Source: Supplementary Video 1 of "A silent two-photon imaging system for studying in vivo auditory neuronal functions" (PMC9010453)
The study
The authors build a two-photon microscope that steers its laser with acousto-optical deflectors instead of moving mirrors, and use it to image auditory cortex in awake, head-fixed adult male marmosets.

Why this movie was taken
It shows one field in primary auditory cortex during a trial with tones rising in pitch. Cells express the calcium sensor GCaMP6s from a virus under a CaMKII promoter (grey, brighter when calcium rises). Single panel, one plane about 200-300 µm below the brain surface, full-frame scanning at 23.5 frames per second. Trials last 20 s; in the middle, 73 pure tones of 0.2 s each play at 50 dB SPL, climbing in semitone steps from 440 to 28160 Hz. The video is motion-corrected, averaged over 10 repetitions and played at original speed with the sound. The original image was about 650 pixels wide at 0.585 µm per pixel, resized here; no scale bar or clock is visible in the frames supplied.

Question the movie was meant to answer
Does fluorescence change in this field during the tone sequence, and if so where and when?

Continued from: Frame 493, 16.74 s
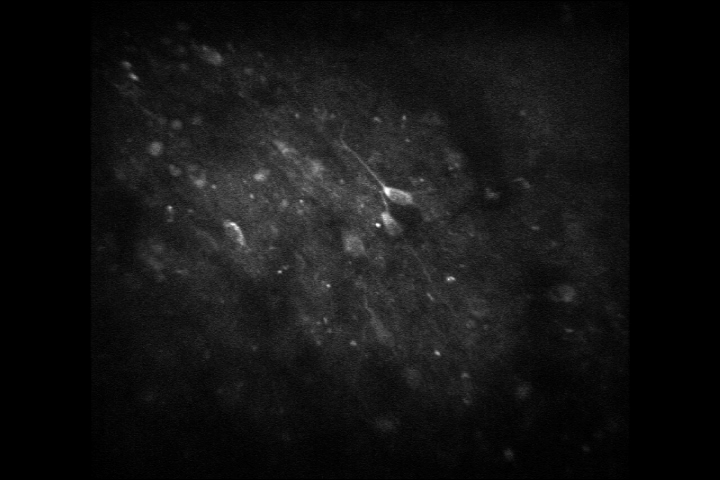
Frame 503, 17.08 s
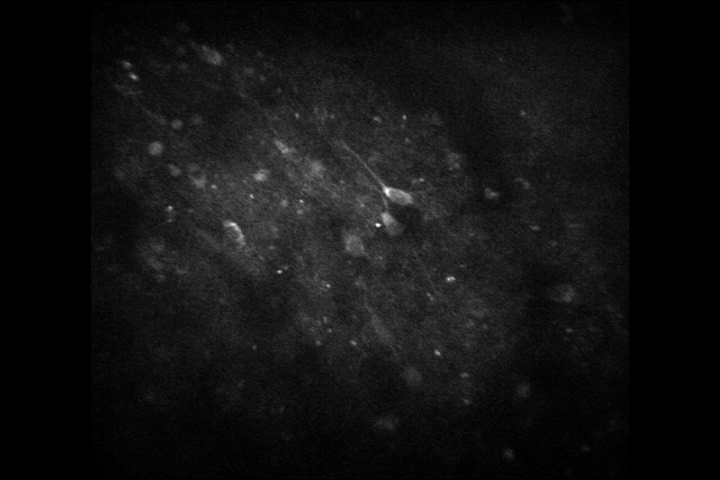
The field as a whole starts to decline as pitch reaches about 25.1-26.6 kHz, just before the final tone if the sequence began near 2.7 s. The second responder loses almost a tenth of its brightness but keeps a cytoplasmic ring around its dimmer nucleus, and its oblique process fades, especially at the far end. The first responder loses more, and the central, curved and filled somata, the neurite below the centre and the neuropil all dim by about 5-15%. Little new calcium entry, with pumps clearing calcium and GCaMP6s slowly releasing it, would explain this, and thin distal neurites may clear faster than the soma.

I see no new rise to these highest tones, so they probably lie above the range that drives this patch at 50 dB. Silence after the sequence will test this: a steady fall would fit decay, while a rise could reflect an offset or spontaneous response. The specks stay constant, so the shared loss is not a loss of light or focus.

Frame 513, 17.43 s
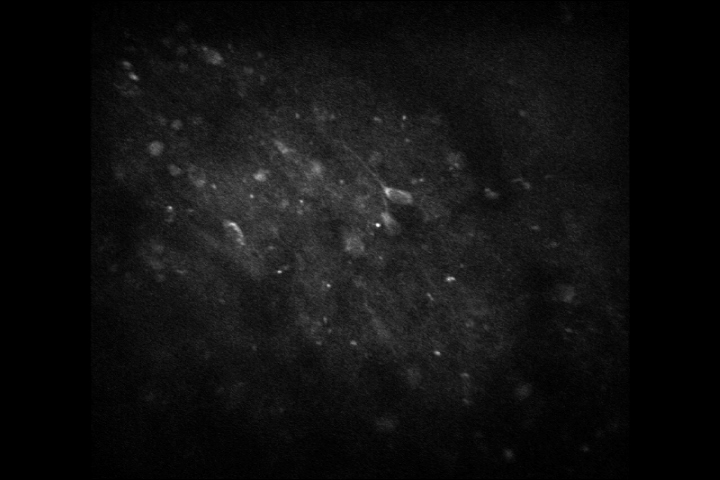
Both responders keep losing calcium signal as the final tone (28.2 kHz) plays and, if the sequence began near 2.7 s, gives way to silence at about 17.3 s. The second cell's soma dims by about a fifth but still shows a cytoplasmic ring, while its oblique process fades to a thin trace, faintest far from the soma. The first responder falls by a similar fraction. This extends the decline that began before the final tone, with no sign of a new rise, so the top tones probably add little calcium, and clearance plus slow GCaMP6s release dominates.

The rest of the patch follows: the central soma, the curved cell and the neuropil all slip a little further. An offset response cannot be judged yet, because only about 0.1 s of silence has passed, too short for a modest GCaMP6s rise to stand out. The speck beside the first soma stays sharp, against a loss of light or focus.

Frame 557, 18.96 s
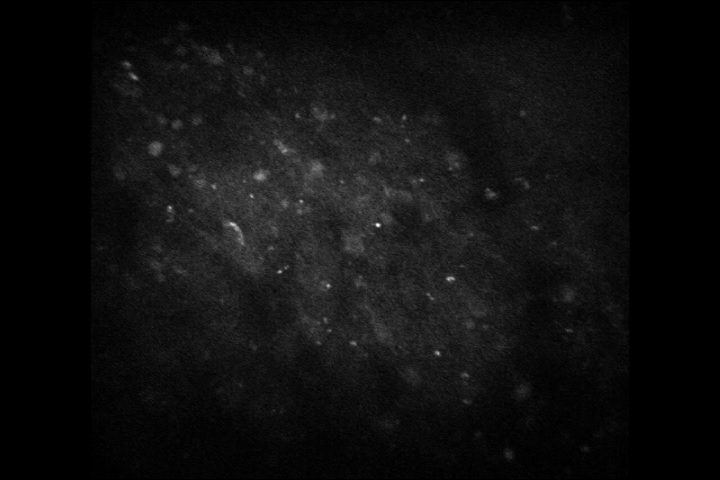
The two neighbouring neurons return almost to rest in the post-tone silence (if the sequence ended near 17.3 s), passing the steady-fall test I set earlier and showing no offset response. The second responder's oblique process disappears first, by about 18.0-18.2 s. Its soma fades fastest before 18 s, then more slowly to a faint ghost, losing half of its remaining excess signal roughly every 0.4-0.5 s. The first responder sinks into the neuropil by about 18.4 s. With spiking reduced, membrane pumps, exchangers and the endoplasmic reticulum would clear calcium, and GCaMP6s would dim as it releases it.

The decay is informative about the earlier plateau: at this rate, the second cell could not have stayed bright from 15.5 to about 17 s without more calcium entry, in line with its renewed peak during tones above 20 kHz.

The neuropil falls a little further until about 17.8 s and then stays flat, so the shared activity has ended too. The nearby speck does not change, so defocus is unlikely, and its constancy favours lipofuscin.

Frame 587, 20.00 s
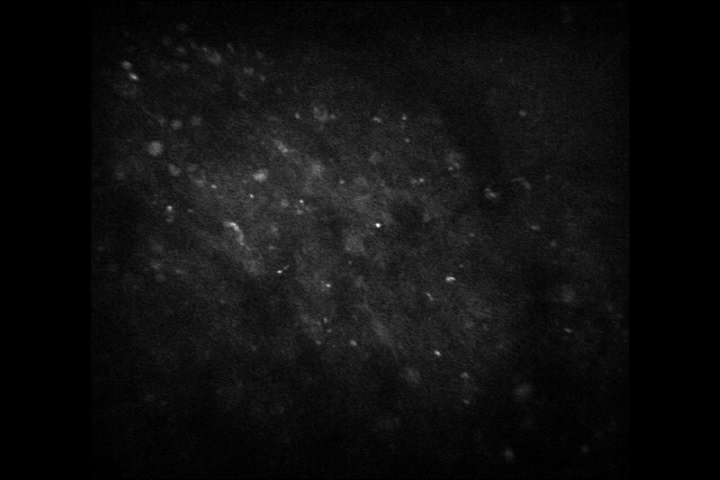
The two responders finish returning to rest in the post-tone silence. The second cell's faint soma lingers until about 19.5 s and has merged with the neuropil by 20 s, while the first leaves only traces beside its steady speck. This slow tail fits the last calcium being cleared and GCaMP6s releasing it. No other cell rises clearly in about 2.7 s of silence (if the tones ended near 17.3 s), so the field shows no obvious offset response.

Across the trial, the patch responded as a population. The neuropil rose by about a third from 11.3 to 12.3 s with the central, filled, far-side and wedge cells, near 5-7 kHz; the curved cell roughly doubled and lasted until about 16 s; and two touching neurons gave the largest rises from 14.9 s, above about 14 kHz. Earlier cells faded as later ones rose, which fits a spread of best frequencies, but ten averaged repetitions cannot show whether each trial contributed.

The neuropil settles slightly below its pre-tone level. The curved rim remains visible without its filled interior, so its resting brightness probably reflects expression or autofluorescence.

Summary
Sound reaches A1 pyramidal neurons through thalamus and local circuits. Their spikes admit calcium, which brightens GCaMP6s and then fades as calcium is cleared and the sensor releases it. Tone pitches below assume that the sequence began at 2.7 s, which is uncertain by a few tenths of a second (one or two semitones).

From about 2.6 to 5.2 s the field slowly lost signal, and up to 11.2 s, roughly 440 Hz to 5 kHz, only small changes followed, including a brief rise in a far-side soma near 9.6 s. From about 11.3 s the whole patch responded: neuropil rose by about a third to a peak near 12.3 s, with the central, filled, far-side and wedge cells. The curved cell, about twice its resting brightness at its peak, lasted from 11.7 to about 16 s. An elongated neuron peaked near 13.3 s, faded, returned at 14.5 s and rose sharply after 14.86 s. Its neighbour started with it, stepped up after 15.3 s, dipped, and peaked again near 16.7 s. Soma and processes brightened together in both, as expected if spikes carry calcium entry into dendrites. From about 16.8 s everything declined, and both cells were near rest by 19.5 s. Compact specks kept their size, brightness and position throughout, so these changes are calcium signals, not focus shifts.

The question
Yes, fluorescence changes during the sequence, across most of the field. Lower-tuned cells and neuropil respond first, near 5-7 kHz; the curved cell spans roughly 6-15 kHz; the two neighbours just beyond the central soma respond most strongly near 15-20 kHz. Compare 7.36 s (quiet), 12.15 s (broad response), 15.00 and 15.97 s (the two neighbours) and 20.00 s (quiet).

The paper's descending-tone movie of the same field is a useful check. There the two neighbours respond early, peaking near 4.5 s (about 17 kHz), and neuropil, the central cell and the branched neurite have a later peak near 8 s (about 6 kHz). Timing therefore follows pitch, not time in the trial. Exact tuning still needs randomised tones and single trials, because the average hides how reliable each response is.

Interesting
1. The elongated neuron had a separate peak near 13.3 s before its main rise at 14.9 s. Multi-peaked tuning is one explanation, but the descending movie shows no clear matching event near 9 kHz. Adaptation that depends on sweep direction, or bursts in a few trials, could explain that. Confidence in two stable peaks is low. Single-trial traces and randomised tones would separate these.

2. The second neighbour reaches half its rise about 0.3 s after the first here, but about 0.2 s before it in the descending movie. The order reverses with pitch, so a small tuning offset, with the second cell higher, fits better than one cell driving the other. Confidence is moderate. Randomised tones would measure the offset; paired recordings could test for connection.

3. Neuropil fell by about 15% during the lowest tones and settled at that same low level in the silence after the sequence. Low tones may have suppressed the patch, or calcium from activity before the tones may simply have cleared. The return to the same level in silence favours the second. Confidence is low. Trials without sound would distinguish them.

